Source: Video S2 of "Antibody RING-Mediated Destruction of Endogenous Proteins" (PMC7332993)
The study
The authors build a single protein reagent by joining a nanobody, which binds one chosen protein, to the RING domain of the ubiquitin E3 ligase RNF4. They put it into cultured human cells and test what it does to the protein the nanobody binds.

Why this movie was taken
It tests a cytoplasmic, cytoskeletal target. The cells are live MCF7 cells (human, female) stably expressing GFP-tubulin (green). The reagent is purified, bacterially made GNb-2xRING: a GFP-binding nanobody with two linked RNF4 RING domains. Red is most probably mCherry protein delivered with it to mark the cells that received it, as in the paper's other delivery experiments; this is not stated for this movie. The text mentions electroporation for GFP-tubulin, but the delivery method for this movie is not stated and could be microinjection. Single panel, green and red merged. Frame interval, duration and scale are not given.

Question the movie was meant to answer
Does the GFP-tubulin signal behave differently over time in red-marked cells and in unmarked neighbours?

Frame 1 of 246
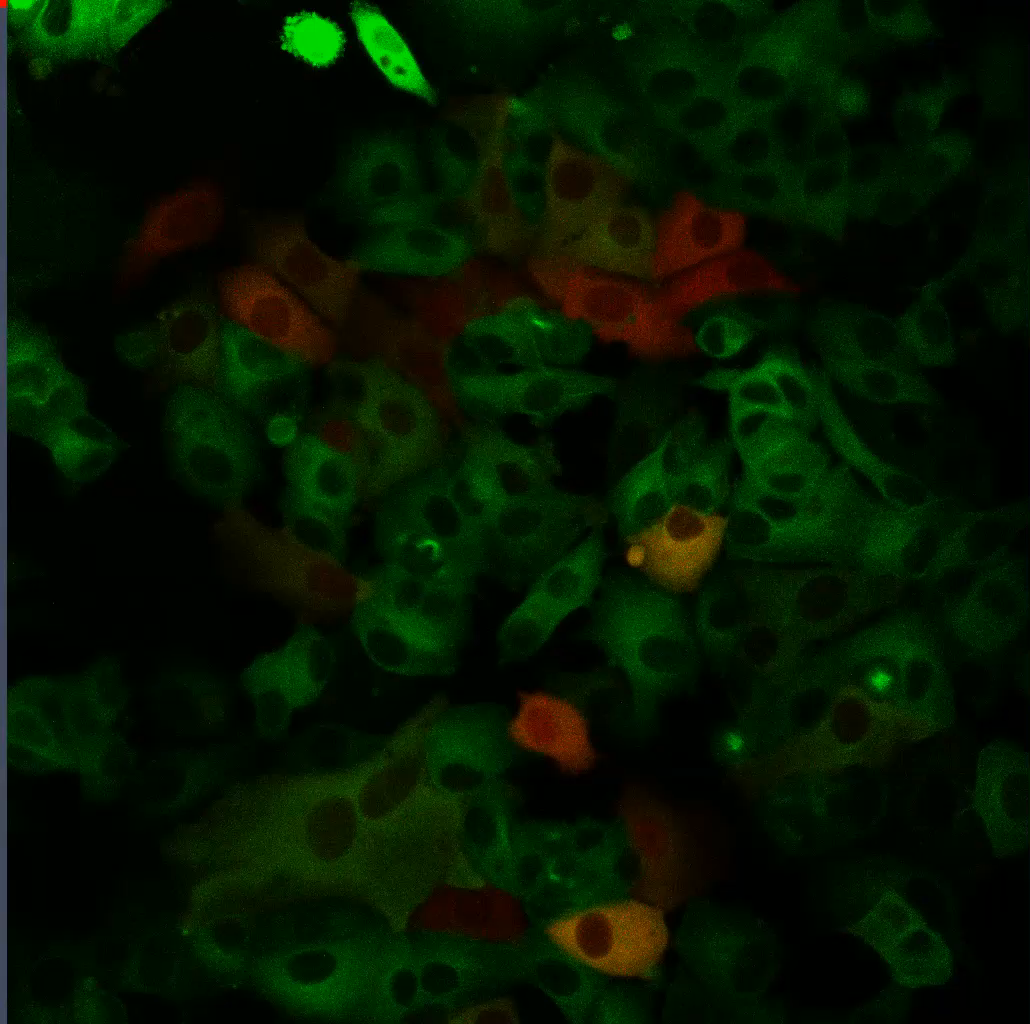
These MCF7 epithelial cells carry tubulin in two exchanging pools, soluble αβ-dimers and the microtubules they build, and GFP-tubulin reports both. In most unmarked cells it fills the cytoplasm and is excluded from nuclei, with some fibrous texture but few resolvable single microtubules. A few compact bright foci are probably mitotic spindles or their poles, where microtubules are dense.

The reagent borrows the cell's own disposal route. The nanobody should grip GFP while the paired RINGs, linked because RNF4 works as a RING dimer (PMC3991395), recruit ubiquitin-loaded E2 and promote ubiquitin transfer to GFP-tubulin, marking it for the proteasome. The test is whether this reaches a cytoskeletal protein that can be locked into polymer; untagged tubulin has no GFP for the nanobody to bind directly.

Delivery has already happened, and unevenly. The presumed mCherry marker ranges from faint to strong, and in most marked cells it is weaker in the nucleus than in the cytoplasm, so it has probably not yet equilibrated across the nuclear envelope and delivery may be recent. Two bright cells, one with a rounded bleb-like body at its edge, hold abundant mCherry and GFP-tubulin. Several spread, fainter cells, including a large, flat, binucleate one, also still contain GFP-tubulin. The strongly mCherry-marked cells of the upper group hold little. Those may have begun degrading it before filming, or may simply have expressed little, since unmarked cells also vary widely. The cells holding both signals will be the informative ones.

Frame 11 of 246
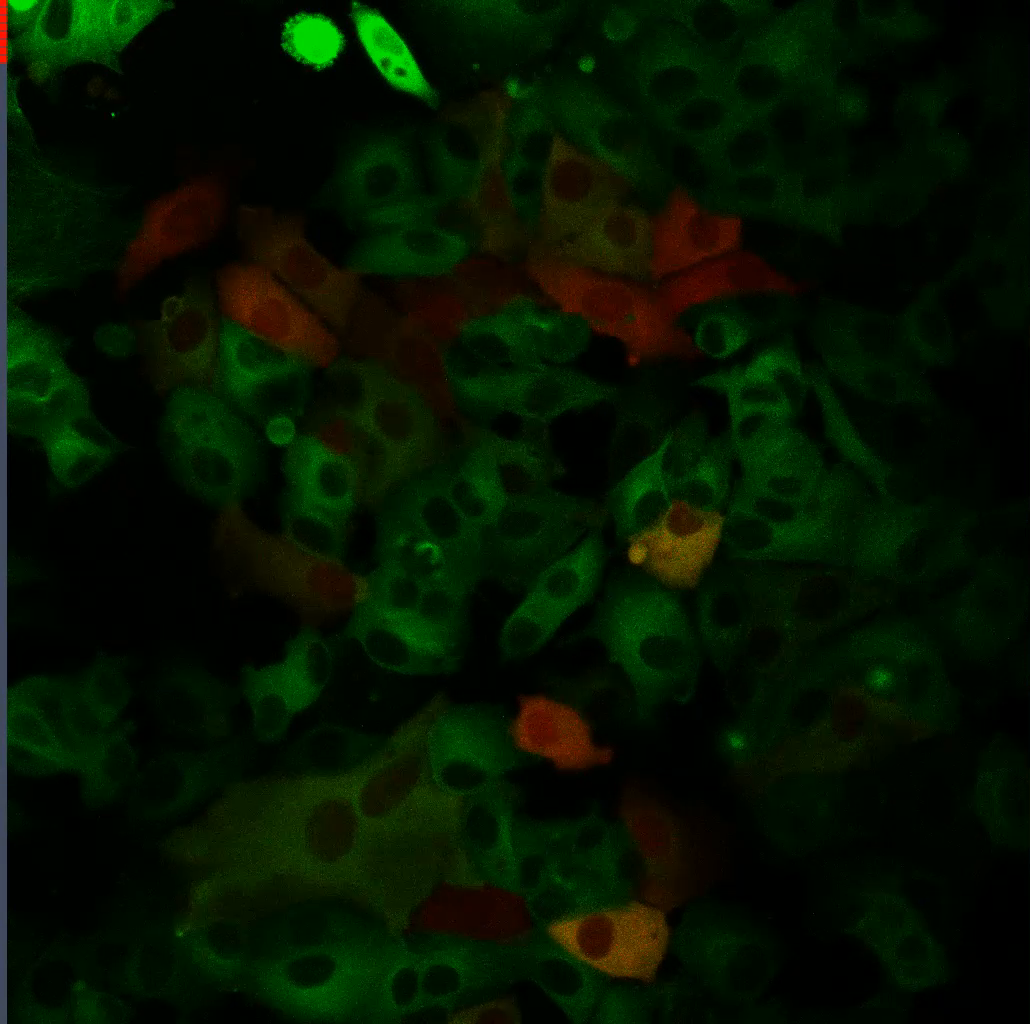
The first selective loss of GFP-tubulin appears in a spread, faintly marked cell next to an unmarked cluster that carries a bright GFP-tubulin arc. Its cytoplasm loses roughly a quarter of its GFP while its mCherry holds steady, and the cluster beside it does not dim. Bleaching or focus would have affected both, so reagent-driven ubiquitination and proteasomal disposal is the likelier cause. The large flat cell shows only a small fall, in the same direction.

The bright double-positive cells have not visibly cleared theirs: both proteins still fill their cytoplasm. Their side of the field dims in marked and unmarked cells alike, and the compact foci there dim too, so a focus or tilt change is probably at work and small GFP losses there should be judged against neighbours. The foci persist without separating, so they do not yet show mitotic progress.

Marked cells remain motile: a compact, mCherry-rich cell with little GFP-tubulin pushes out a short tail, and another gains a small marginal bulge. Both are probably actin-driven edge activity and do not by themselves indicate tubulin loss or toxicity.

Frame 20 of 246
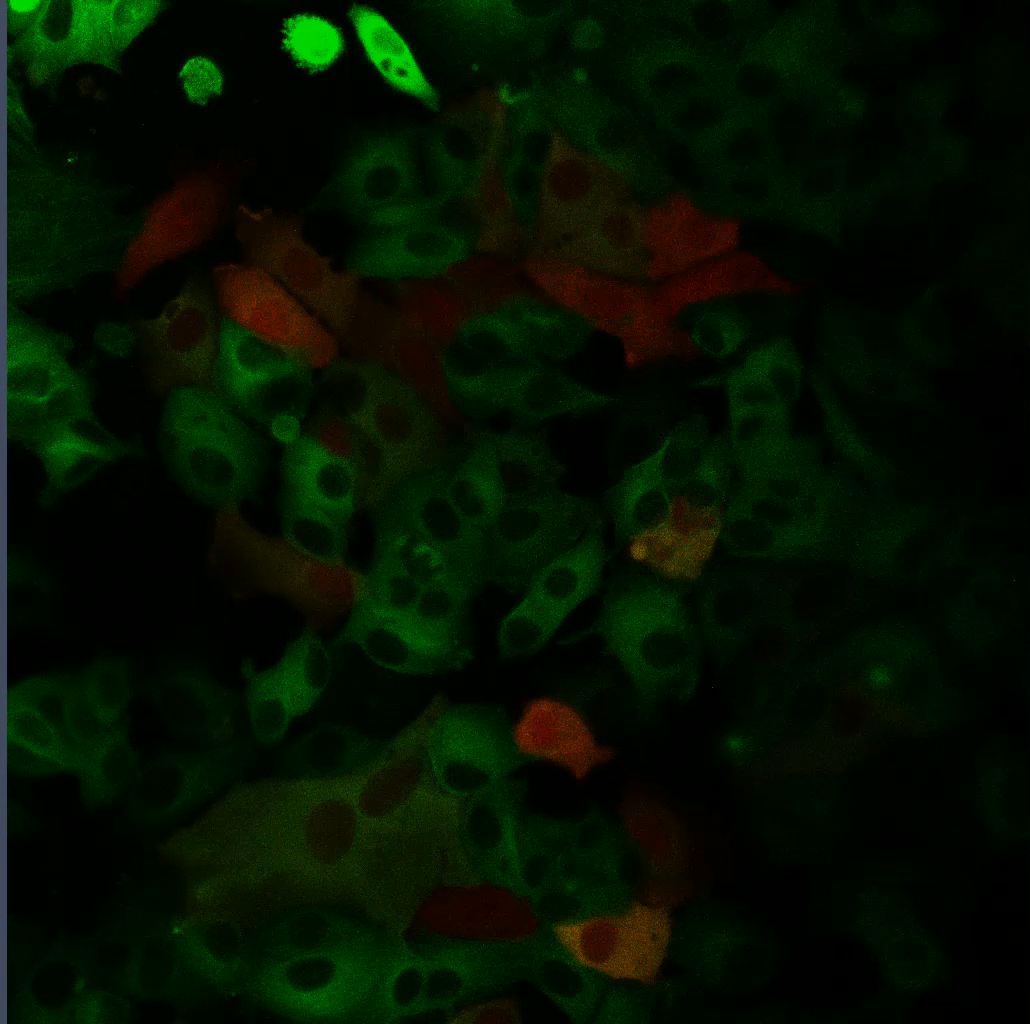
Selective GFP-tubulin loss continues in the spread, fainter cells rather than the strongly marked ones. The large flat cell loses about a seventh of its GFP in this interval while its mCherry holds, and the spread cell beside the arc-bearing cluster loses more, against steady unmarked neighbours on that side. The strongly marked elongated cell is unchanged: it was already GFP-poor and keeps the same low GFP and the same mCherry. Its nucleus is becoming harder to tell from its cytoplasm for another reason, because mCherry is moving into nuclei in several marked cells. A fading nuclear outline is therefore no sign of tubulin loss.

The cell with the bleb-like body is uninformative here: its mCherry falls along with its GFP, and unmarked neighbours dim too, so the focus drift explains much of this. The lower double-positive cell also dims in both and still holds substantial GFP-tubulin.

A rounded GFP-positive cell appears abruptly in the cell-free gap, probably a loose cell settling. In the unmarked cluster, the GFP-tubulin arc looks fainter and patchier, which could be rearrangement or the focus drift.

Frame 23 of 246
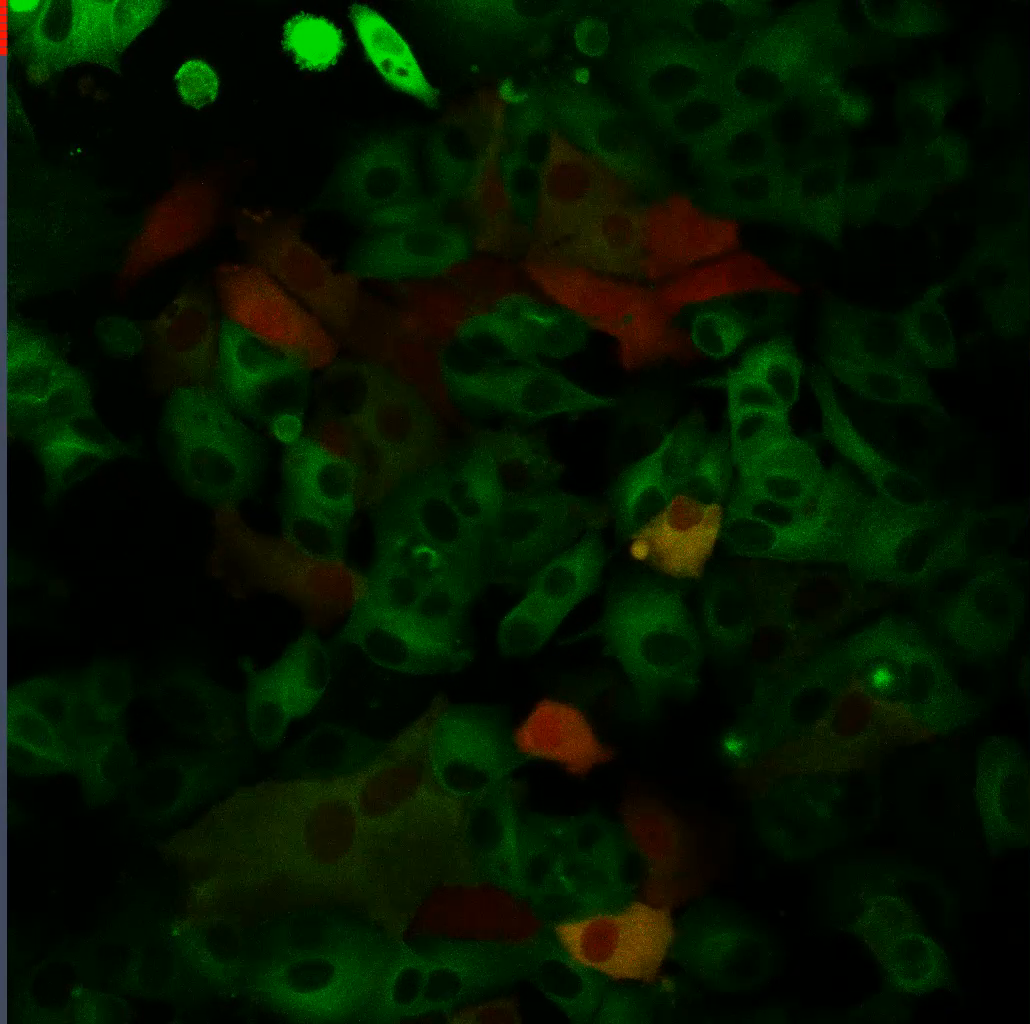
The cell with the bleb-like body has not lost its GFP-tubulin. Its GFP and mCherry both recover abruptly, together with GFP in the unmarked cells around it and in the compact foci. No cell could resynthesise and fold that much tubulin in one step across a whole neighbourhood, so this is a refocus, and the earlier fall there was optical. The two bright double-positive cells are back near their starting GFP, or slightly below it with mCherry down by as much, so the tagged pool still outlasts whatever reagent they received.

The refocus does not restore the spread, fainter cells. The large flat cell lies where focus hardly changed and has lost over a quarter of its starting GFP at steady mCherry. The cell beside the arc-bearing cluster has lost about two-fifths. A faintly marked cell next to one of the foci regains its mCherry but only part of its GFP, beside unmarked cells that recover almost fully. Recovery of one protein without the other is what selective disposal predicts.

The arc in the unmarked cluster is sharp again, so its patchiness was probably a change of focal plane. The foci still show no separation that would indicate mitotic progress.

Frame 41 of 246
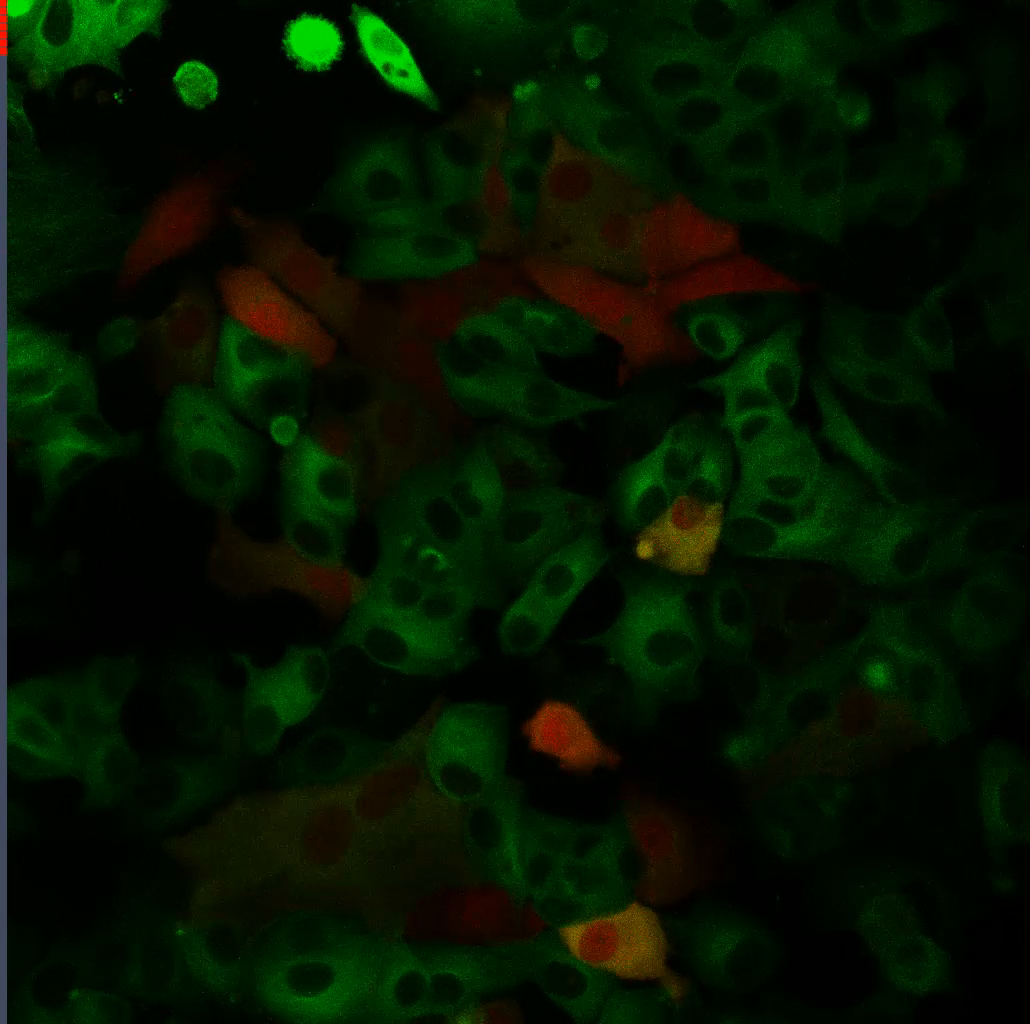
The large, flat, faintly marked cell is now clearly losing its GFP-tubulin. Its cytoplasmic GFP falls by about a third in this interval, to roughly half its starting level, while its mCherry does not fall and the adjoining unmarked cell stays bright. Ubiquitination and proteasomal turnover outpacing tubulin supply would produce this. The spread cell beside the arc-bearing cluster falls further, and a binucleate cell with barely detectable mCherry, next to the cell with the bleb-like body, darkens as well, so a small dose may be enough.

The two bright double-positive cells do not follow. The cell with the bleb-like body keeps a GFP-rich cytoplasm with an undiminished GFP-to-mCherry balance, and the lower one stays GFP-rich while extending a small process. In both, as in the other marked cells, mCherry keeps accumulating in the nucleus.

The bleb-like body draws in against its cell and gains a broader base, so cytoplasm is probably flowing back as cortical actin re-forms. The compact mCherry-rich cell gradually pulls in, and its brightening is mostly mCherry entering the nucleus with some thickening. Unmarked cells also reshape, so this motility is not specific to the reagent. The GFP foci blur along with nearby cells, which points to focus drift, so spindle disassembly need not be invoked.

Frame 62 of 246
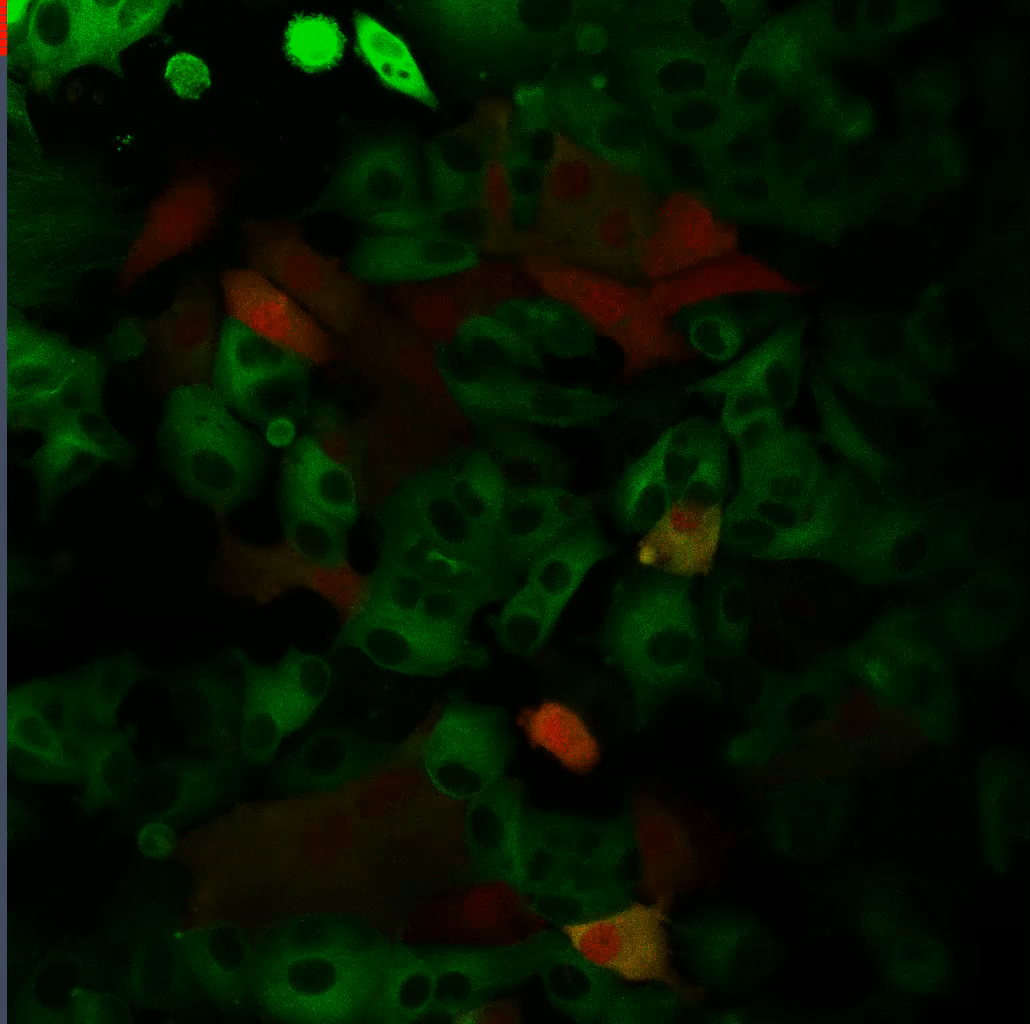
The large flat cell goes on clearing its tagged tubulin: its GFP drops by a further two-fifths, to under a third of its starting level, while its mCherry holds. The nuclei now carry more mCherry than the cytoplasm, so the cell reads as mCherry brightest at its nuclei, the reverse of the start. The faintly marked binucleate cell beside the bleb-bearing cell has become almost invisible between GFP-rich neighbours; it looks like a gap but is a cell whose GFP-tubulin has gone. Focus drift cannot pick out marked cells this way.

The bright double-positive cells keep theirs. The cell with the bleb-like body dims in GFP and mCherry together, as do unmarked neighbours, so this is not selective. The lower one stays GFP-rich; its earlier process thins and it extends another toward its faintly marked neighbour.

The compact mCherry-rich cell raises small bumps at one end, retracts its tail well into the interval, then rounds into an oval. Actomyosin contraction with weakened adhesion probably drives this; stress or tubulin loss could trigger it. Its mCherry-rich nucleus remains distinct, which argues against mitotic entry.

In the unmarked cluster, the GFP-tubulin arc straightens into a thin streak between nuclei. A reorienting microtubule bundle would do this, but the arc earlier bordered a rounded GFP-poor clearing with small foci on either side, so a late-mitotic central bundle is also possible.

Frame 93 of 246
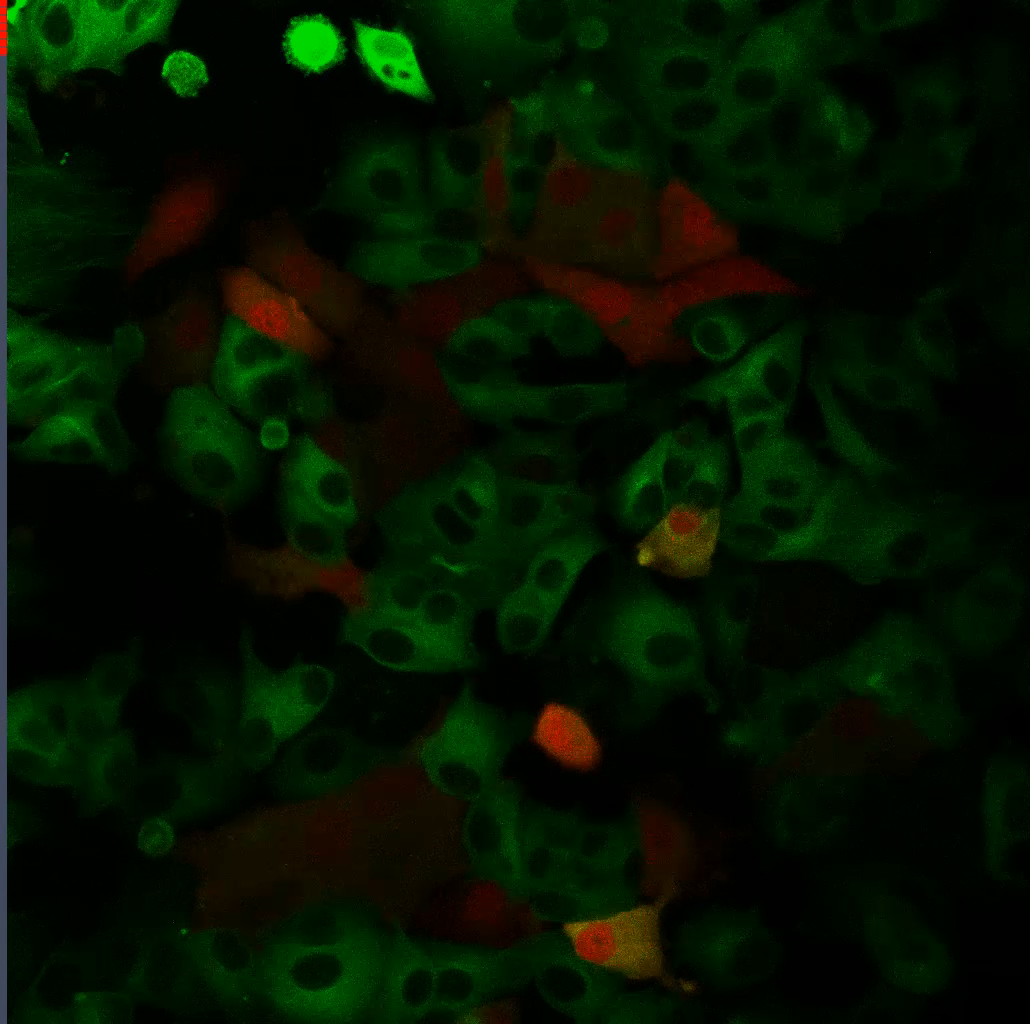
The large, flat, faintly marked cell reaches the end of its loss in this interval: its GFP falls only slightly more, then levels off at about a quarter of its starting value, while adjoining unmarked cells keep their GFP-tubulin. A floor of this kind could mean that slow resynthesis now balances disposal, that some tubulin is protected, or that little but background remains. The nuclei stand out as mCherry-rich spots, not as holes in the cytoplasmic signal, because mCherry has continued to enter them. The same mCherry enrichment appears in nuclei throughout the marked population, including cells that keep GFP, so it reports the marker and not tubulin. A 27 kDa protein can cross nuclear pores passively, but exceeding the cytoplasm suggests nuclear retention or a greater accessible volume in the nucleus.

The two bright double-positive cells still hold abundant cytoplasmic GFP-tubulin, so any loss there is much slower. The bleb-like body narrows into a blunt point continuous with its cell.

The compact mCherry-rich cell smooths away its marginal bumps but stays oval, with no visible spindle or division, which weakens the mitotic-entry explanation. In the unmarked cluster, the GFP-tubulin streak persists between nuclei, as expected of a fairly stable bundle.

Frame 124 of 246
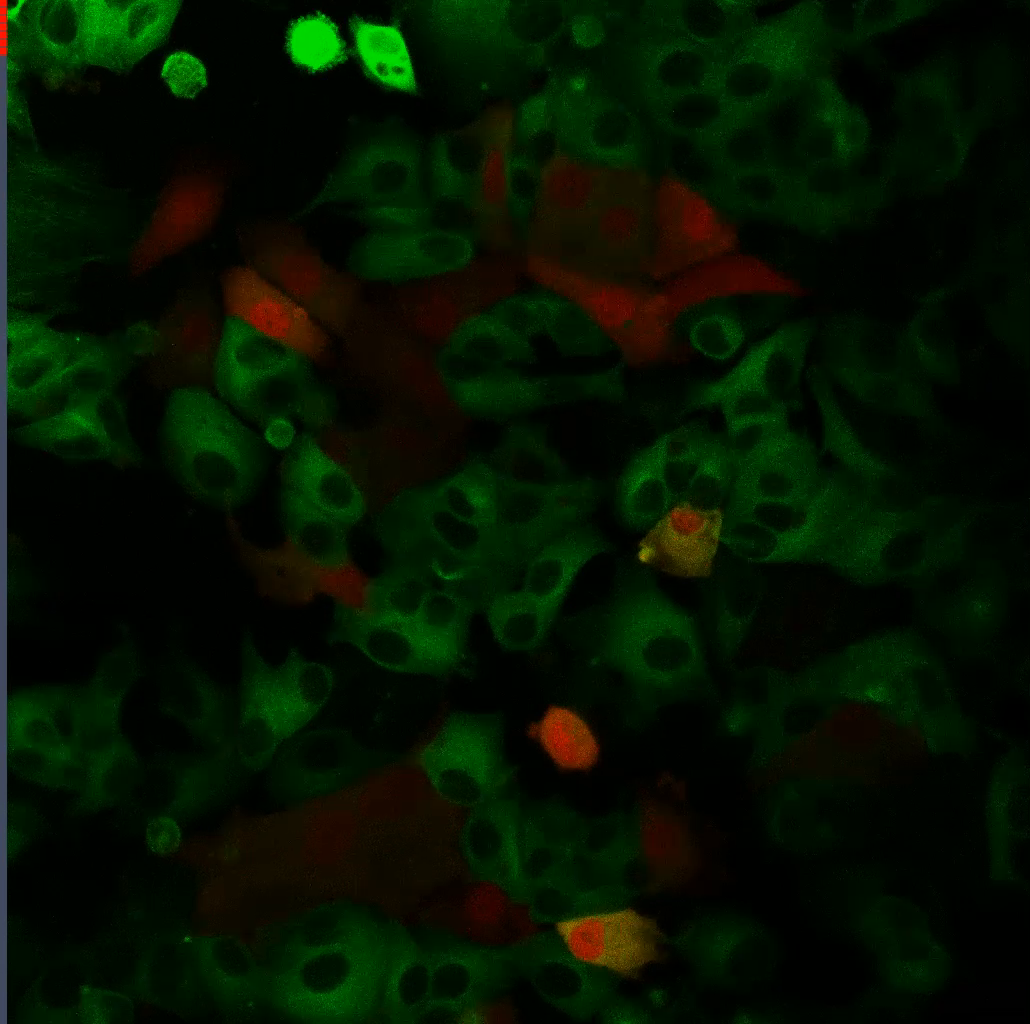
The depleted cells stay depleted. The large flat cell holds its low GFP level, at about a quarter of where it began, with no sign of recovery, and its nuclei remain visible as mCherry-rich areas. Resynthesis is therefore not outrunning disposal, so the reagent probably remains active, although a slow tubulin supply could look the same over this unknown time.

The bright double-positive cells go on reshaping while keeping their GFP-tubulin. In the cell with the bleb-like body, cytoplasmic GFP shows no drop relative to mCherry, so half the movie has passed without visible clearance there. Low reagent activity, a large tubulin pool or protection within polymer could each explain this.

The lower double-positive cell withdraws its two thin processes in turn, the one toward its faintly marked neighbour last, leaving a ragged edge; the neighbour then puts out a frayed protrusion, probably through actin-driven turnover of edges and contacts.

The compact mCherry-rich cell stays oval but resumes small bulges, first on one flank and then on another. This suggests a contractile cortex, not progressive collapse. Its mCherry-rich centre is an intact nucleus excluding GFP-tubulin, which further weakens mitosis. In the unmarked cluster, the presumed microtubule bundle bends back into an arc.

